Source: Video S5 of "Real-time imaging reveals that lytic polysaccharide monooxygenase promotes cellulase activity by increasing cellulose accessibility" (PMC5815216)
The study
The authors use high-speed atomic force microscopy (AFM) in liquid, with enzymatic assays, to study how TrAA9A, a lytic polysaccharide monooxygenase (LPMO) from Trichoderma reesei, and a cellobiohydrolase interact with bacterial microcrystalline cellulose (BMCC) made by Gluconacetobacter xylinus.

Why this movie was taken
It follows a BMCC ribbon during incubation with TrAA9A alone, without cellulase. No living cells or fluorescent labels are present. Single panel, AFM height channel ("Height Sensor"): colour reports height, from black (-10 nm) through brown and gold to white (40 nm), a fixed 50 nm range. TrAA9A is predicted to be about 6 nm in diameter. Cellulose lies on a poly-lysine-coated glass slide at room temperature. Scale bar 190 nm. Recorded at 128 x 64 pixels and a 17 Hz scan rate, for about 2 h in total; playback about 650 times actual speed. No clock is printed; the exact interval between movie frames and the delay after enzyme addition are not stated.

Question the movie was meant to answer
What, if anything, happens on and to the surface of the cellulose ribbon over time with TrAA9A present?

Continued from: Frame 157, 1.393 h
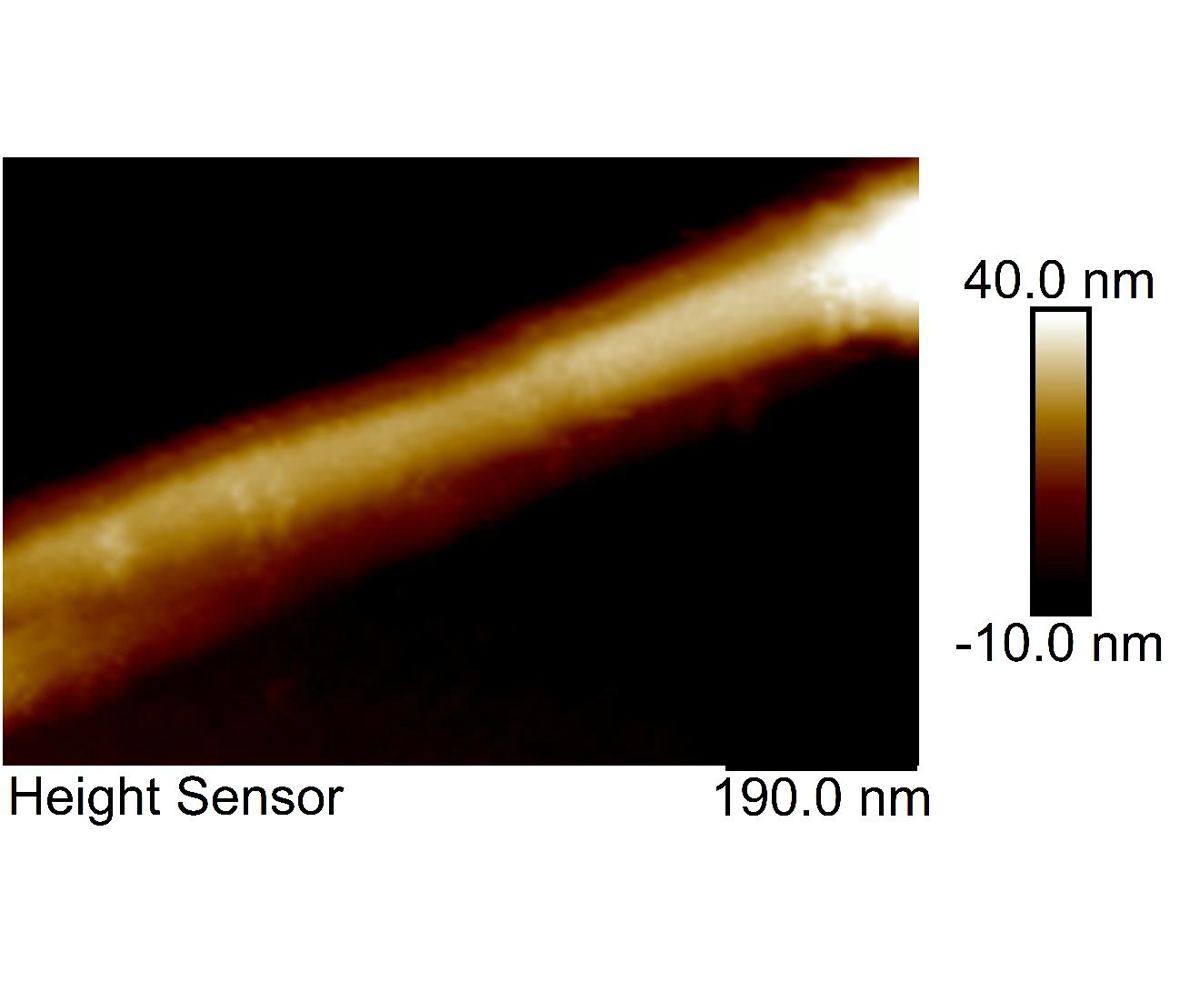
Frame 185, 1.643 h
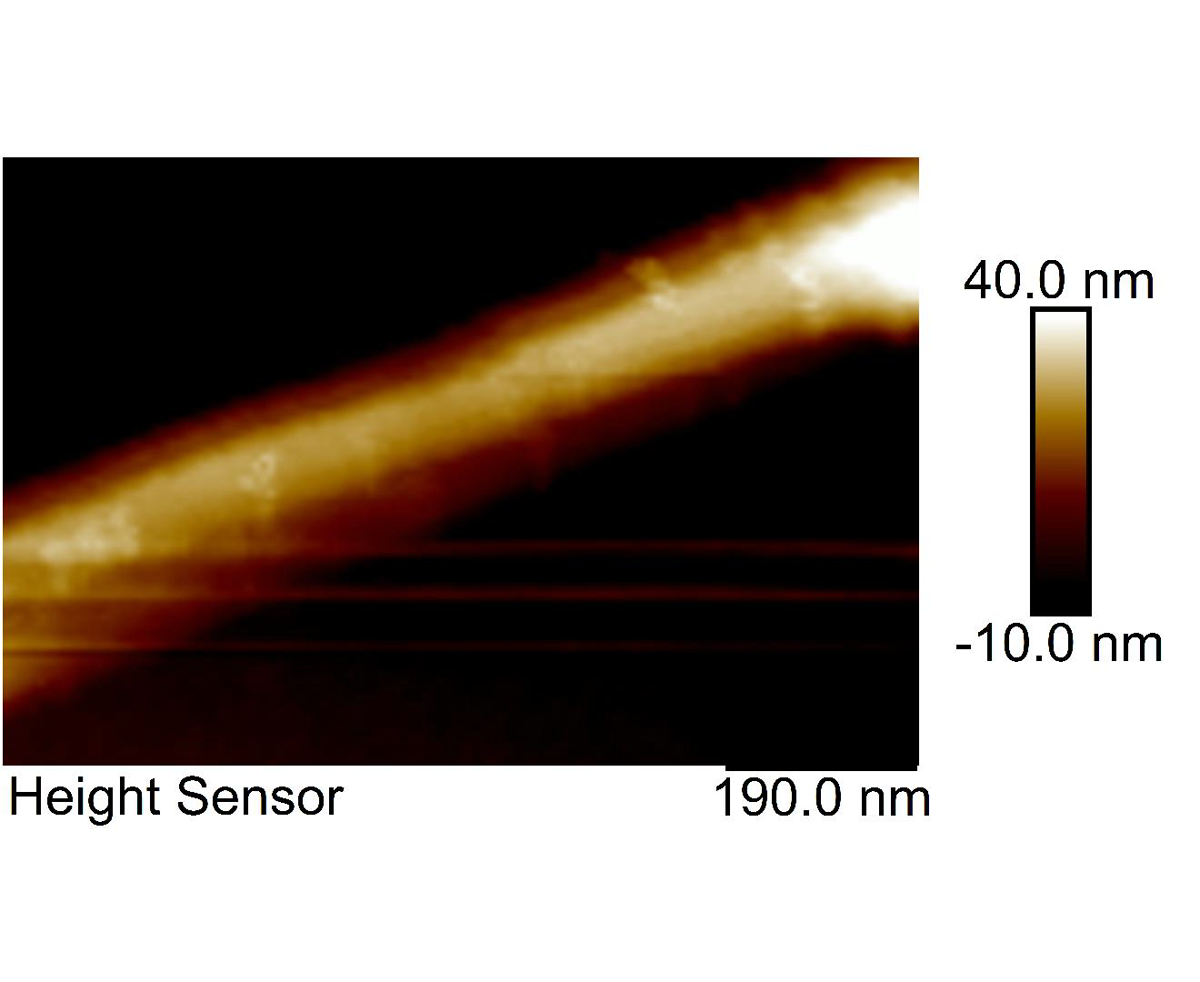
TrAA9A, if it forms these deposits, is collecting on the ribbon again, so the loss along the thinner half was temporary. A compact cluster, 8-9 nm tall and about 30 nm wide, appeared beside the site between the thinner end and mid-ribbon at 1.411 h and was gone by 1.429 h. Material a little taller than one enzyme that stays for two scans fits a small cluster binding briefly, or a short microfibril end lifting. The site now holds a raised cluster once more. The surviving bump near the thinner end broadened more slowly, mostly by 1.598 h, into a rough patch about 90 nm long.

The upper flank near the thicker end roughened again from 1.402 h. Its specks then turned up at different places over roughly 150 nm, back and forth, while the thinner-end marks shifted far less. That fits loosely bound enzyme exchanging between sites or being pushed by the tip; a loosened microfibril could flicker too, but would more likely stay near its attachment. The small lower-flank mark faded by about 1.44 h, and others appeared nearer mid-ribbon.

The lines crossing glass and cellulose are scan disturbance. The crest stays continuous, without visible splitting, so repeated binding is better supported than cleavage.

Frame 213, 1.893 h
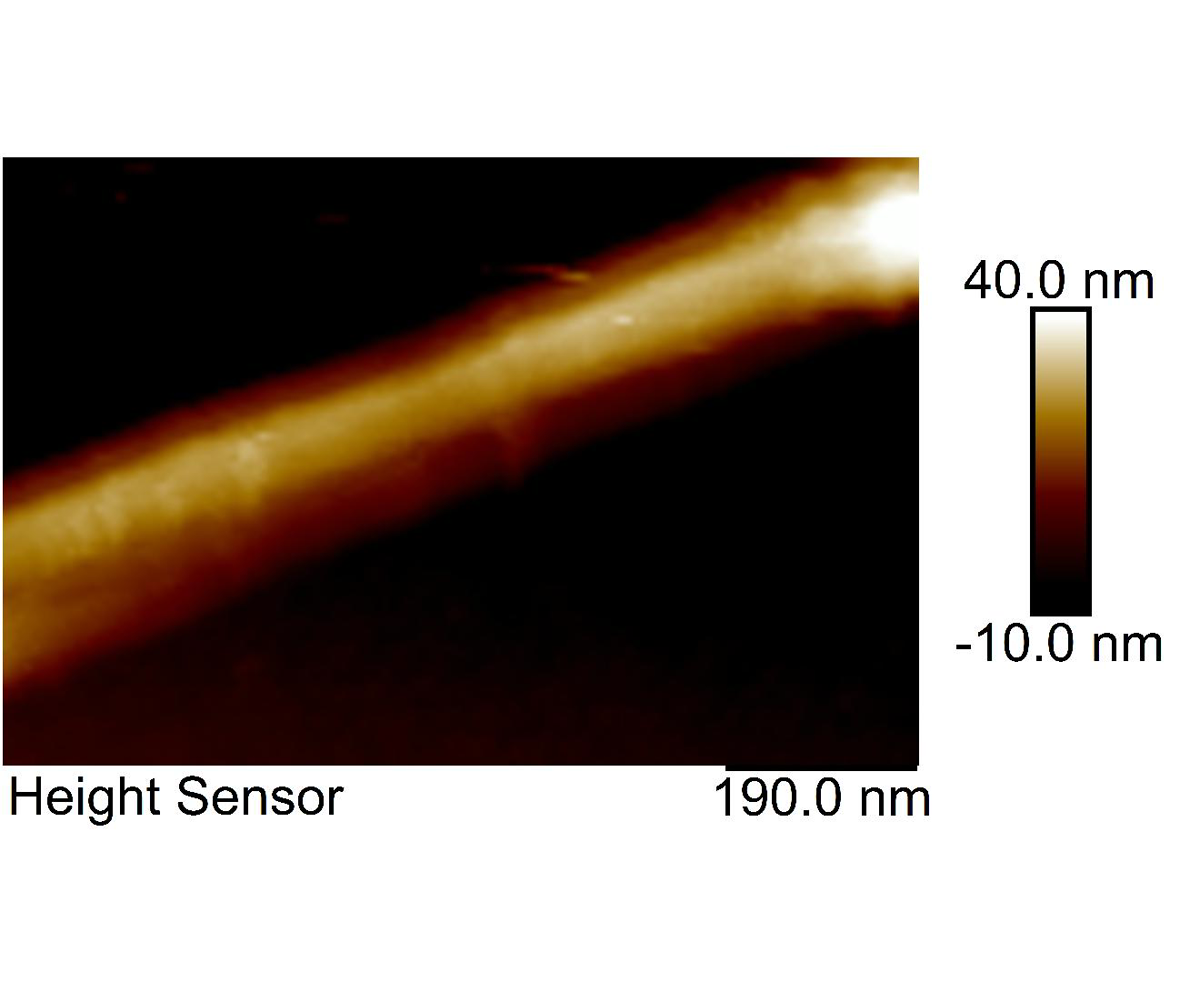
TrAA9A, if it forms these deposits, is again being lost from the thinner half of the ribbon, so the renewed collecting was also brief. The rough patch at the thinner end has flattened into faint ripples. A new mid-ribbon bump, about 5 nm tall and within reach of one enzyme's height, appeared at 1.670 h, spread raggedly down the flank by 1.750 h, was reduced to specks at 1.768-1.777 h and had gone by 1.786 h, leaving smooth cellulose. Weakly held enzyme leaving or being swept off fits, though a microfibril lifting and settling would too.

The site between the thinner end and mid-ribbon instead faded and refilled repeatedly, and holds a small bump now, which supports a locally accessible or disordered patch of cellulose. The upper flank toward the thicker end stayed restless: rough until about 1.71 h, then mostly smooth, then carrying a bump at 1.866 h and a bright streaky patch at 1.884 h. The new streak there is probably tip noise, since similar marks lie over bare glass. A small new mark also stands on the lower flank just past mid-ribbon.

The thicker end reads slightly lower, but the glass reads higher, so a levelling change would explain that. After nearly two hours the bundle shows no split, pit or clear thinning; single-bond oxidation could still be occurring unseen.

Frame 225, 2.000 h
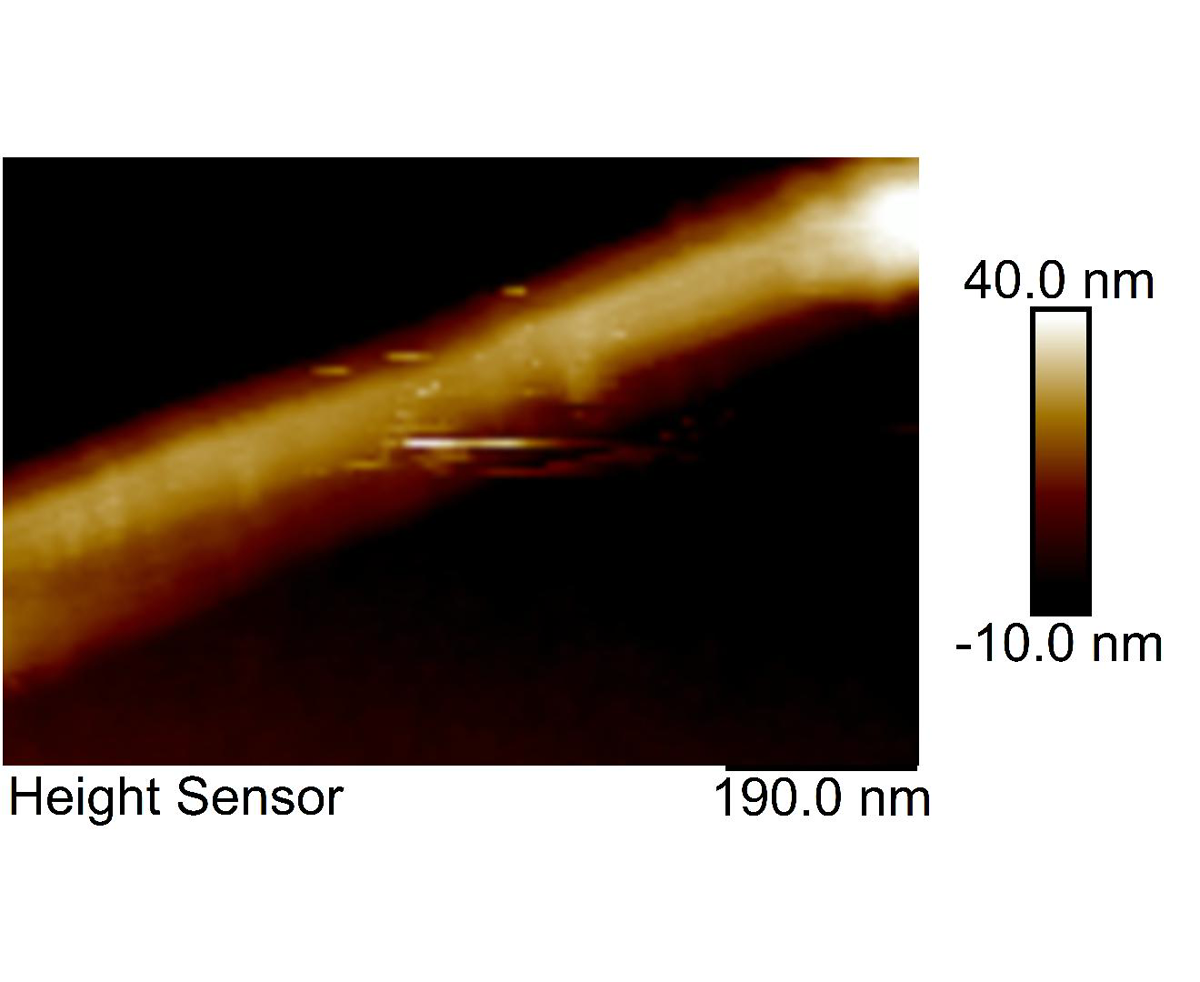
TrAA9A, if it forms these deposits, first left the ribbon almost bare, and the last scans then became disturbed by something loose or by the tip itself. Specks and streaks moved about the upper flank until 1.920 h and had cleared at 1.929 h; the lower-flank mark past mid-ribbon was gone by 1.938 h. Only faint ripples remained toward the thinner end, and the long-used site between it and mid-ribbon kept just a weak bump. That supports reversible surface binding rather than lasting accumulation.

Streaks then lay over the lower side and glass near the thicker half at 1.955 h, and a longer one starting past mid-ribbon at 1.991 h. At 2.000 h another streak over 100 nm long lies nearer the thinner end, among scattered specks, with a lump about 10 nm tall on the lower flank. All run along the scan direction and off the cellulose onto glass, so debris or an enzyme aggregate dragged by the tip, or a tracking fault, fits better than a microfibril fixed at one end. They partly hide the flank, so local damage there cannot be judged.

The crest remains continuous and about as high as at the start. The lower flank toward the thicker end reads several nanometres lower against the crest than at first, but much of that came in a step when the field moved at 1.000 h, so levelling or the tip could explain it. TrAA9A alone has not clearly thinned or split this ribbon in two hours, though cuts too small to resolve remain possible.

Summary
Glucan chains pack tightly in the microfibrils of this cellulose ribbon. LPMOs are known to cleave such chains oxidatively in place, given a reductant and an oxygen co-substrate, but a cut chain may stay held by its neighbours. The ribbon began smooth (0.000 h); its apparent tapering at 0.018 h was a levelling fault, reversed by 0.027 h. Raised material, probably TrAA9A, then gathered in patches, at least four by 0.277 h. Most measured deposits stood about 5-9 nm high, close to one or two enzymes. One lump beside the side strand was about 15 nm tall, present from 0.232 h and gone in a single scan after 0.330 h. Ragged patches formed and dispersed within minutes. Other deposits held their sites longer: one near the thinner end from about 0.05 to 1.30 h, and a lower-flank patch nearer the thicker end from about 0.28 to 1.23 h. Neighbouring thinner-half deposits swelled and emptied in turn between 1.196 and 1.348 h, thinned by 1.393 h, and collected again by 1.643 h. The surface was nearly bare by 1.946 h, before streaks from loose material or the tip at 1.955, 1.991 and 2.000 h. Throughout, the bundle stayed continuous, and its shared shifts were drift or re-positioning.

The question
The movie answers this partly. Material appears on the ribbon, moves between nearby sites and leaves, as the 0.277, 0.946, 1.196 and 1.946 h frames show. Reversible TrAA9A binding is the likeliest explanation, but nothing labels the enzyme and no enzyme-free control is shown here, so loosened microfibrils and tip effects remain possible. Comparing the start with 1.946 h, I see no lasting pit or split, and the levelled crest agrees within about 1-2 nm along most of its length. One flank toward the thicker end reads several nanometres lower against the crest, much of it in a step at re-positioning, so thinning is not established there. In the companion movie with TlCel7A added, over about six hours, a ribbon visibly loses material and splits into strands, so this kind of imaging can show degradation. TrAA9A alone did not clearly degrade this ribbon. Whether it cut chains is unanswered, because single-bond oxidation need not change height at this resolution. Other LPMOs have been seen by AFM to loosen fibrils only late and in a minority of crystals (PMC5638905).

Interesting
First, the mid-ribbon site and the one between it and the thinner end emptied and refilled repeatedly, the latter within about a minute at 0.902-0.911 h. They may be disordered or accessible cellulose. I am moderately confident of the recurrence but not its cause. Mapping the bare ribbon at higher resolution before adding enzyme would test this.

Second, some bumps lasted from half an hour to over an hour, while ragged patches turned over in minutes. Single molecules of other LPMOs stay about a minute or less (PMC5638905, PMC12699106), so the long-lived bumps are probably enzymes exchanging at one site, clusters, or lifted cellulose, rather than one bound molecule. Confidence is moderate, since exchange between frames would be missed. Faster imaging at several tip forces, with labelled enzyme, would separate release from sweeping.

Third, deposits thinned out late, despite brief recoveries. Enzyme inactivation, depletion or changed binding sites could contribute, but one ribbon makes this tentative. Adding fresh enzyme, comparing active with copper-free TrAA9A with and without reductant, and measuring oxidised products would distinguish these.

